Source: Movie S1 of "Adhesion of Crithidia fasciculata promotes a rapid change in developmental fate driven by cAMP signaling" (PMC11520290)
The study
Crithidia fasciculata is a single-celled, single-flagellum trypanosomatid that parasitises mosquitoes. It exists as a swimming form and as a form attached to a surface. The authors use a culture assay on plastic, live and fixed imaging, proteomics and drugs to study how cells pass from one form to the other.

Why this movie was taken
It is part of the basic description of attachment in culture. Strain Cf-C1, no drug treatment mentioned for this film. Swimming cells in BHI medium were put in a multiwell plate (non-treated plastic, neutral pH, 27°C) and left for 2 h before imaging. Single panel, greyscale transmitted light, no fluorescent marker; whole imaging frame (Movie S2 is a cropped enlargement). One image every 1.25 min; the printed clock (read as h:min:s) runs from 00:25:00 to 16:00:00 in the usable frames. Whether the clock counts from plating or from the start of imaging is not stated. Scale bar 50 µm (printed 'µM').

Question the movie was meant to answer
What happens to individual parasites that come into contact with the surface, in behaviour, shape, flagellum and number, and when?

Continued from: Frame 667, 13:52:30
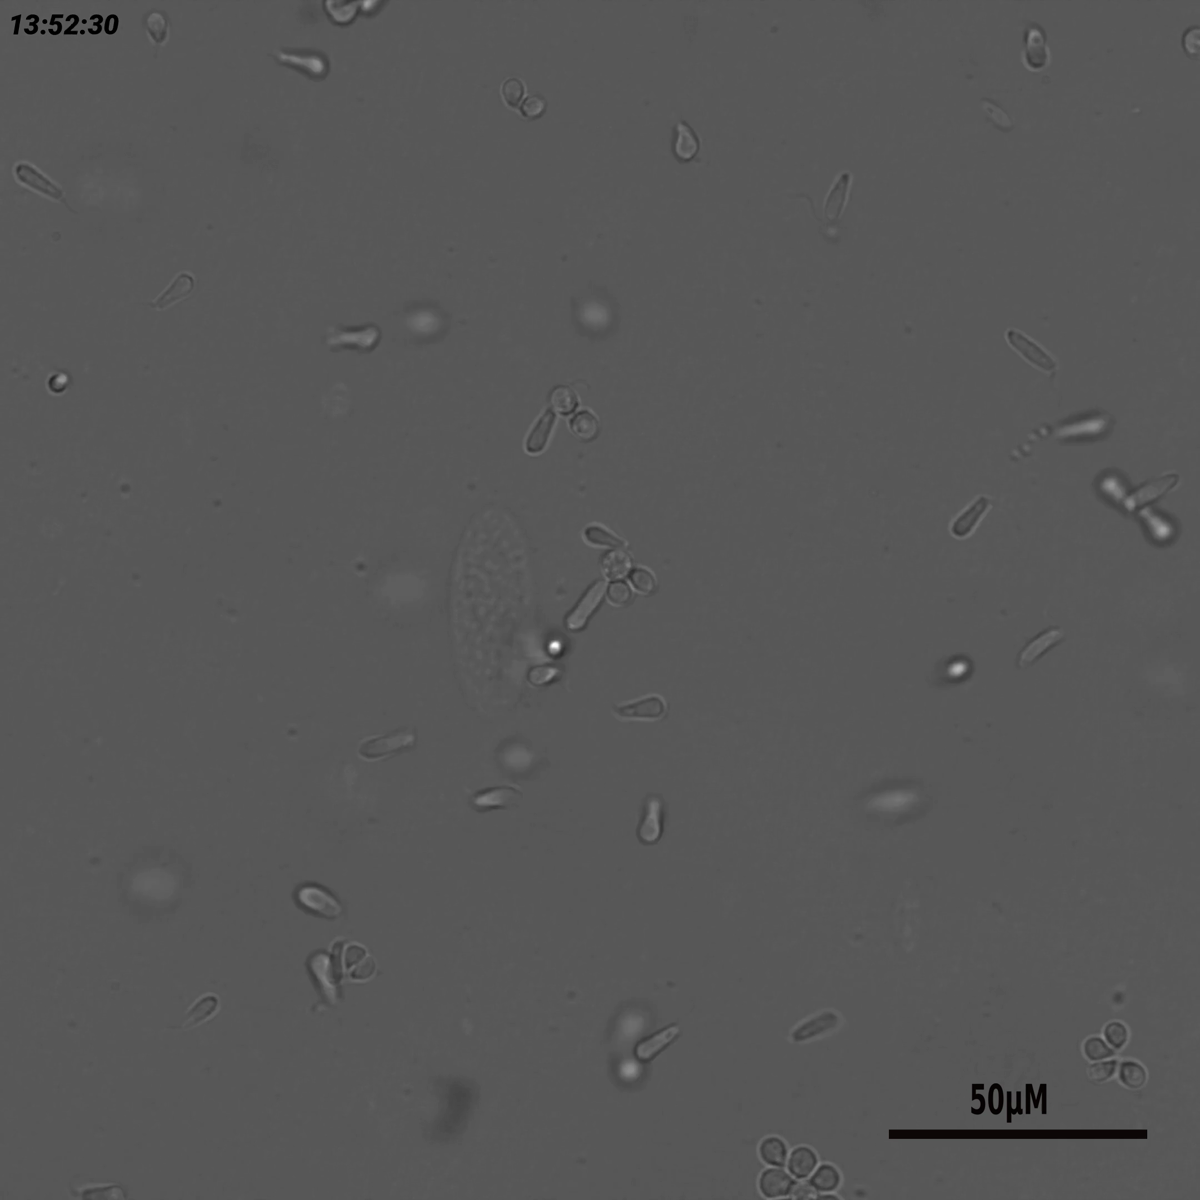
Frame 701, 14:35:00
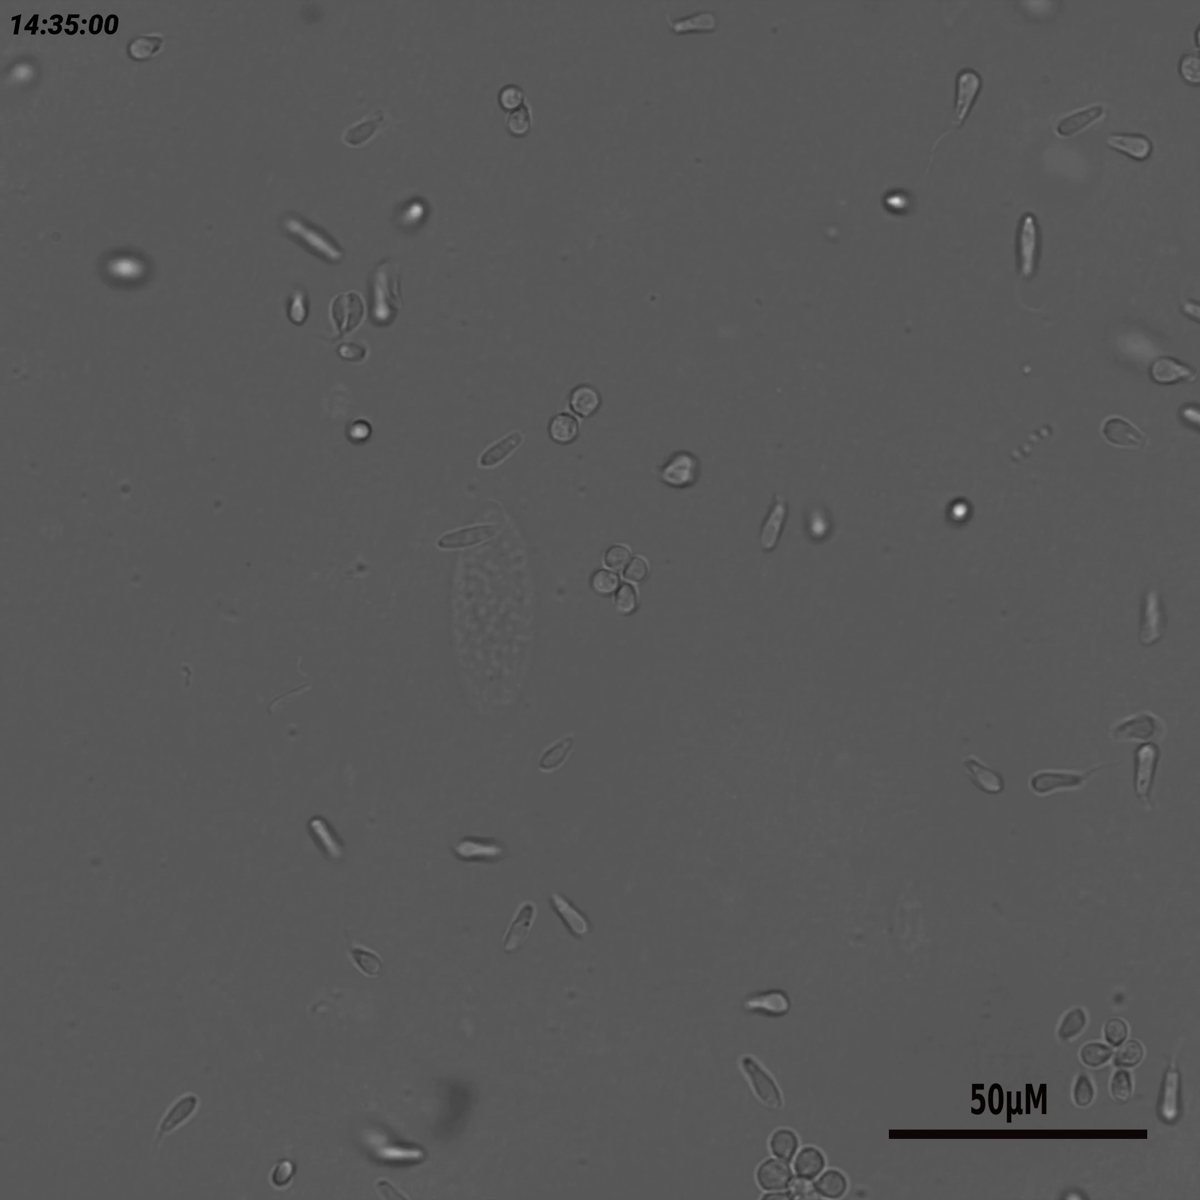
The first central family has caught up to four cells: its larger, grainy member furrowed at about 14:10–14:25 and two cells of about 5 µm now sit in its place, a little over an hour after its sister divided. Its slender neighbours have left, as expected of visitors.

The second central pair has stayed near 6 µm and keeps turning with its midpoint fixed within about a micrometre, so growth continues without lost anchorage. The top pair also persists. The oldest rosette enlarges without a clear new division, while the lower-right one keeps four cells. Two pointed parasites came beside it at about 14:27, too late to be its daughters; one is still close against it.

At lower left the newly divided sisters have parted: one left by 14:10, and the other stays, pivoting about a narrow end with its flagellum still visible. At upper left the settler that came as half of a two-lobed body also holds its place and has become broader.

Single cells still turn over. A broad parasite with an internal line, newly arrived at upper left, may be a dividing swimmer, although a curled flagellum could look similar.

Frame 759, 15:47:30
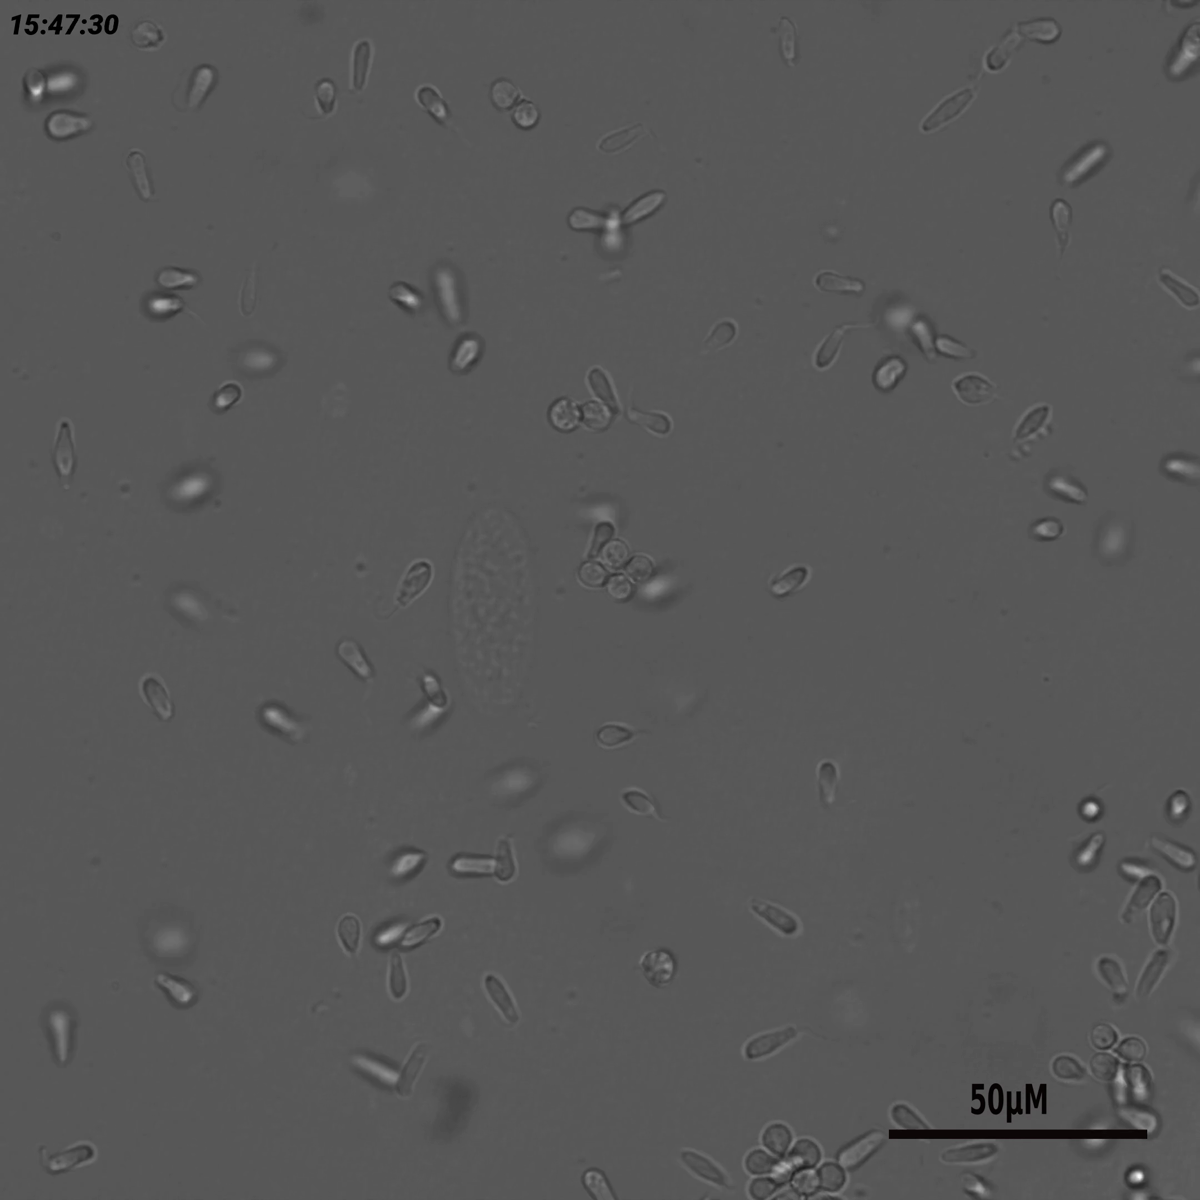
The parasites are now growing in two compartments: swimmers crowd the plastic while attached lineages enlarge in place. Roughly 60 single cells are in or near focus, up from about 35 in 73 minutes. Other work saw rosettes release swimmers (PMC6687205), but none of these has visibly done so, so swimmers dividing in the medium are the likeliest source.

In the oldest rosette the left member furrowed from about 14:40 and was two cells by 15:00. The top pair has grown and pivoted around a fixed midpoint. The second central pair, over 6 µm across, is undivided about 5.3 hours after it formed, at the long end of the cycles seen here.

New settlers keep arriving. A round, grainy cell below the central groups has held since 15:00. Nearby, a cell with a cleavage line landed at about 15:02, parted into two by 15:15, and left one daughter behind. A pear-shaped cell at top left has held its narrow end since about 15:10, its long flagellum still free. The lower-left cell persists, its flagellum no longer obvious; the pointed cell beside the lower-right rosette also stays. The upper-left settler is now spherical with a faint crease.

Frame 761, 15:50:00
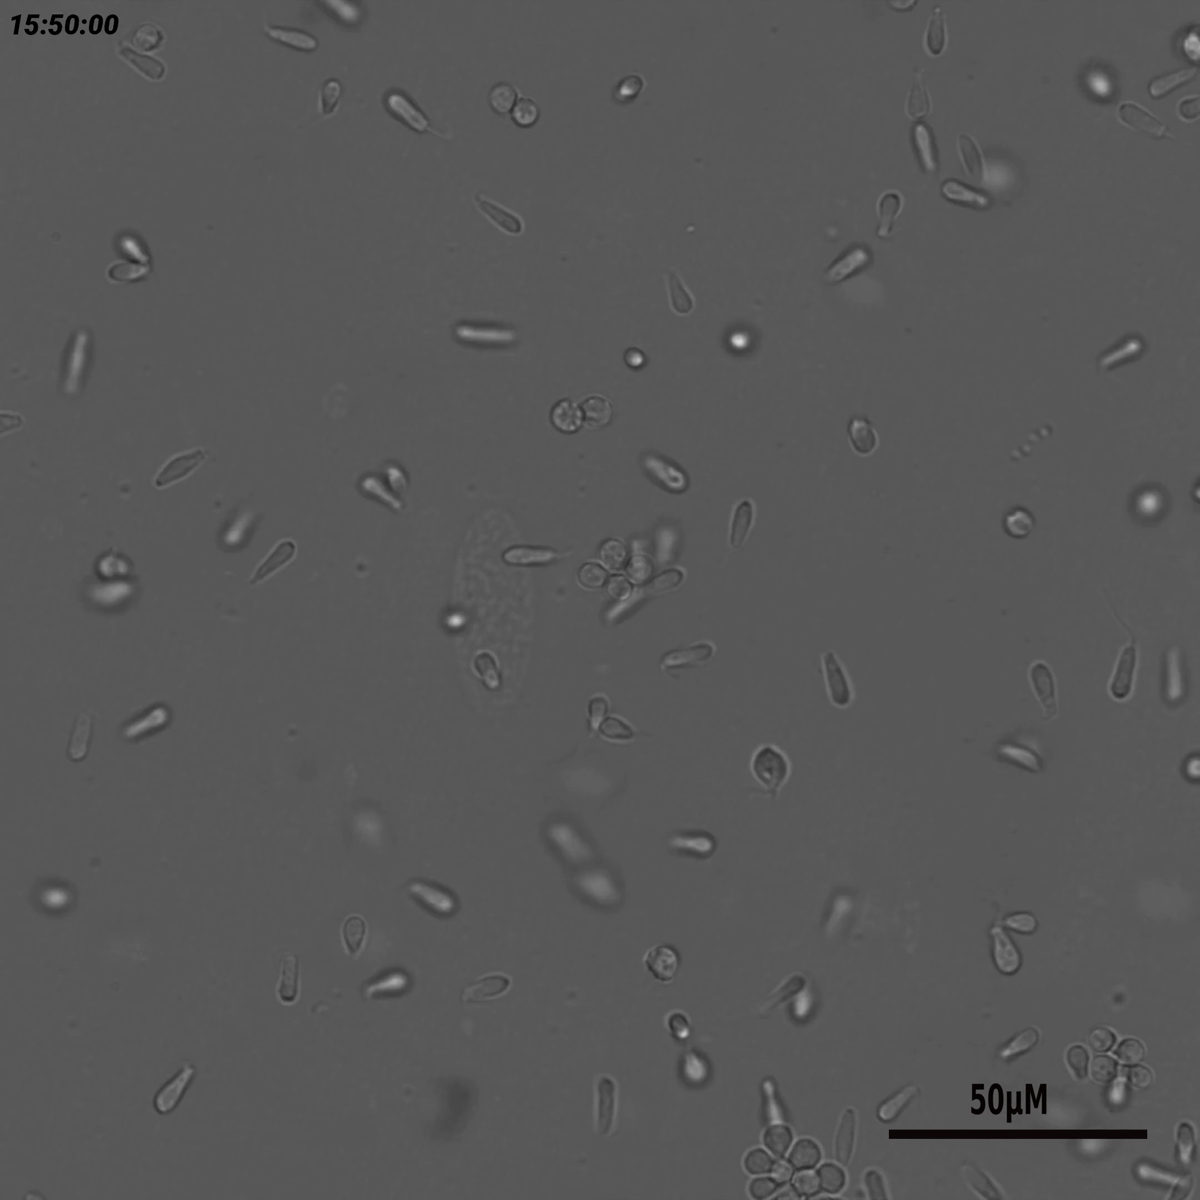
The parasites are sorting themselves within minutes: swimmers keep exchanging at the plastic while attached lineages hold fast. In 2.5 minutes nearly all of the roughly 60 single cells have changed place, yet their number stays similar, so the crowd is a rapidly mixing population rather than new settlers. Slender cells have left the second central pair and others now touch the four-cell central rosette, confirming them as visitors.

The attached families keep their members within about a micrometre, with no completed division. The round, grainy cell below the central groups also remains, without a clear furrow, but the crease in the rounded upper-left settler is deepening, probably into a cleavage furrow.

The pear-shaped settlers stand out against this traffic. The one at lower left keeps its narrow end almost fixed, as does the one at top left, and the cell beside the lower-right rosette pivoted within about 2 µm. Each has now held its site for between about 40 minutes and two hours, much longer than any visitor. Probably their flagella are anchoring them, although the top-left cell still has a long free flagellum and no adhesive pad is resolved.

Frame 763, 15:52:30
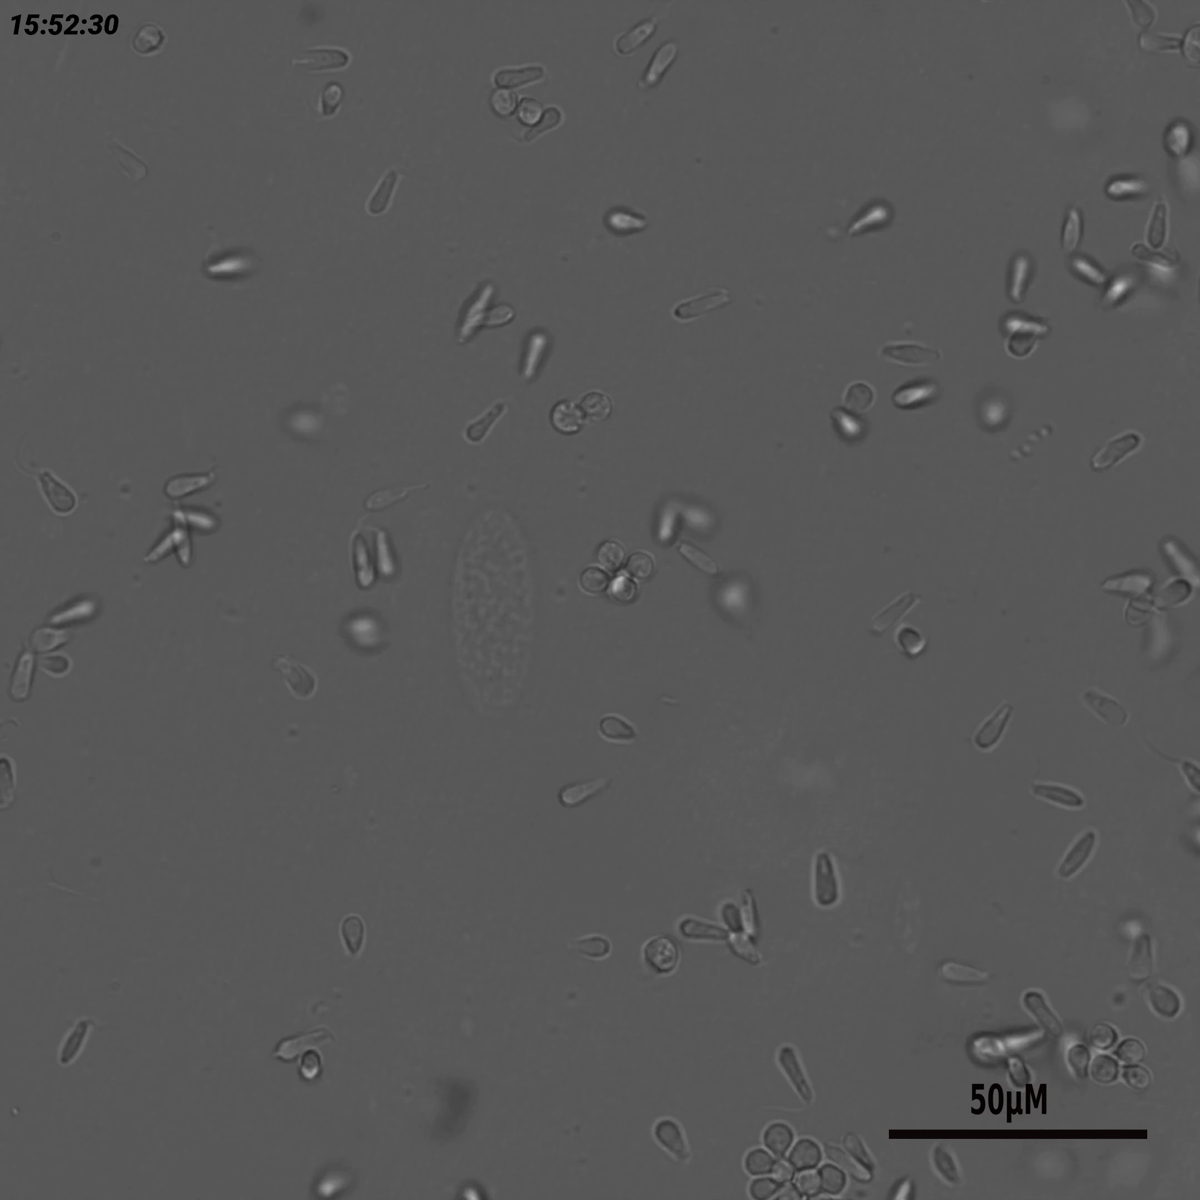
Cells anchored to the plastic are holding through continuous swimmer traffic. The pear-shaped settlers at lower left, top left and beside the lower-right rosette moved under a micrometre in 2.5 minutes. The daughter left below the central rosette by a dividing swimmer also held its place while a touching visitor left it, so these are lasting residents rather than passing contacts.

The upper-left settler is cleaving: its outline is still single but a line now divides it into two lobes. The rosettes keep their members, with no new division. The second central pair pivoted slightly, and the round, grainy cell shifted only about a micrometre without a clear furrow. Swimmers have left the four-cell rosette and now flank the top pair.

Elsewhere, several clusters of about four slender parasites have appeared, some with tapered ends meeting. Division cannot build them this fast, so swimmers probably clumped or arrived together, perhaps through flagellar contacts. A cluster alone is therefore no proof of attached growth.

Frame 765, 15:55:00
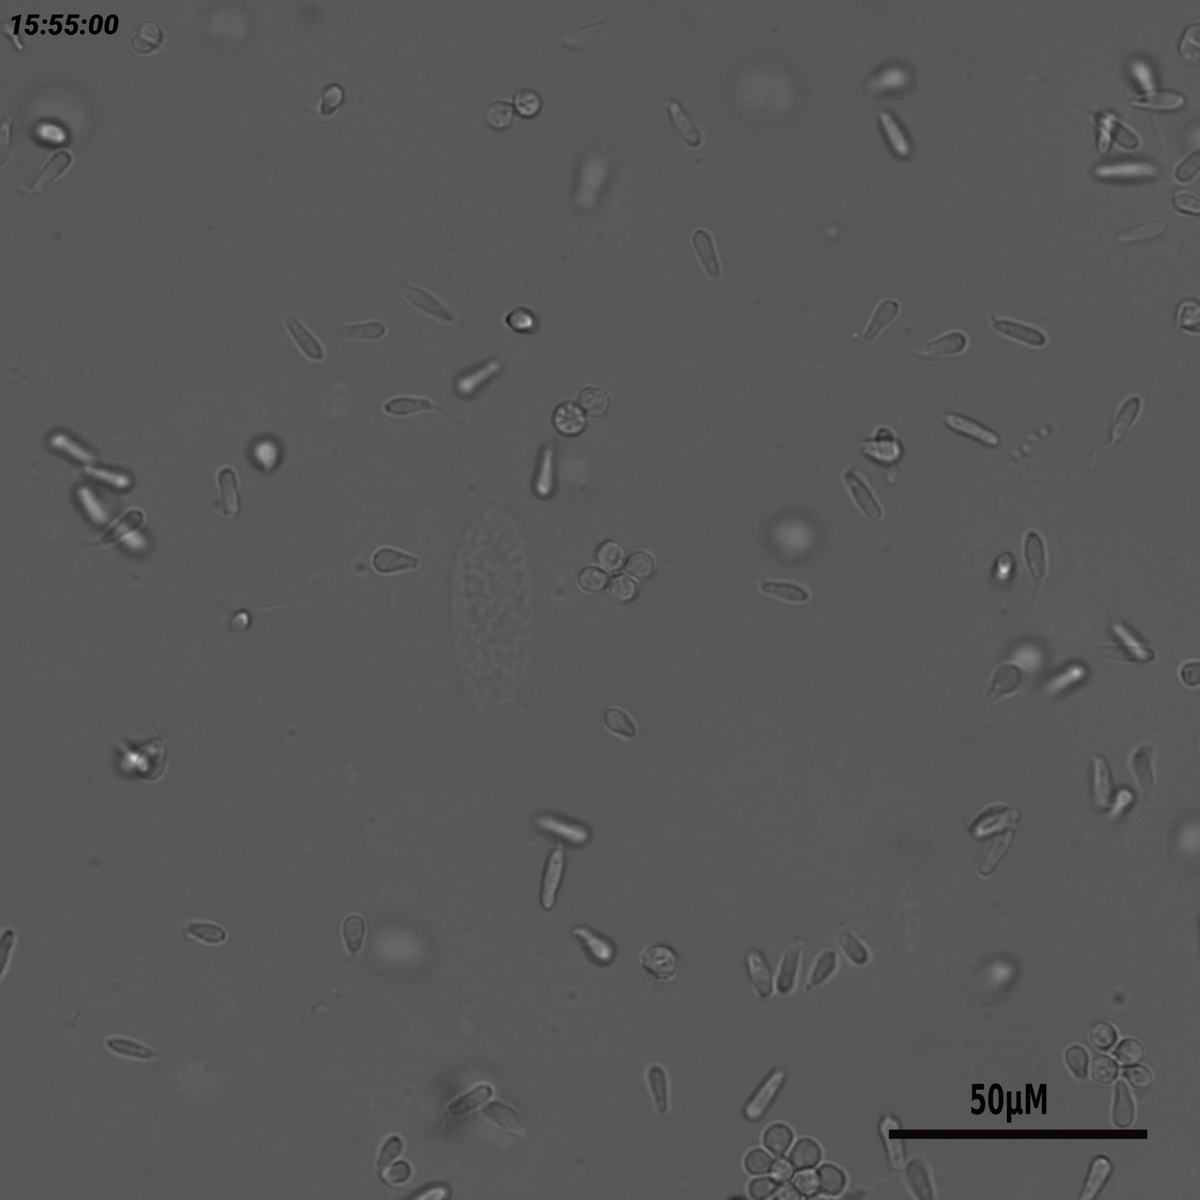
The attached parasites are holding their places while the swimmers around them remix within minutes. The clumps of slender cells seen earlier have broken up or left, and others have formed elsewhere, which supports brief contact over growth. Near the round, grainy cell, four slender parasites now lie apart in a row where a clump sat, possibly its members loosening or new arrivals.

At upper left cleavage has advanced: two lobes now show inside the settler's outline, still pressed together. The top pair has lost both flanking visitors and swung its axis by about 45° with its midpoint fixed within about a micrometre, so its anchorage holds but is flexible. The three pear-shaped settlers keep their sites. The cell below the central rosette also remains, its body tilting while its narrow end stays nearly still, as expected if the flagellum is the anchor, though no adhesive pad is resolved.

The rosettes show no new division, and the grainy cell still has no clear furrow. A new pear-shaped parasite points its narrow end at the lower-right rosette, probably as a visitor.

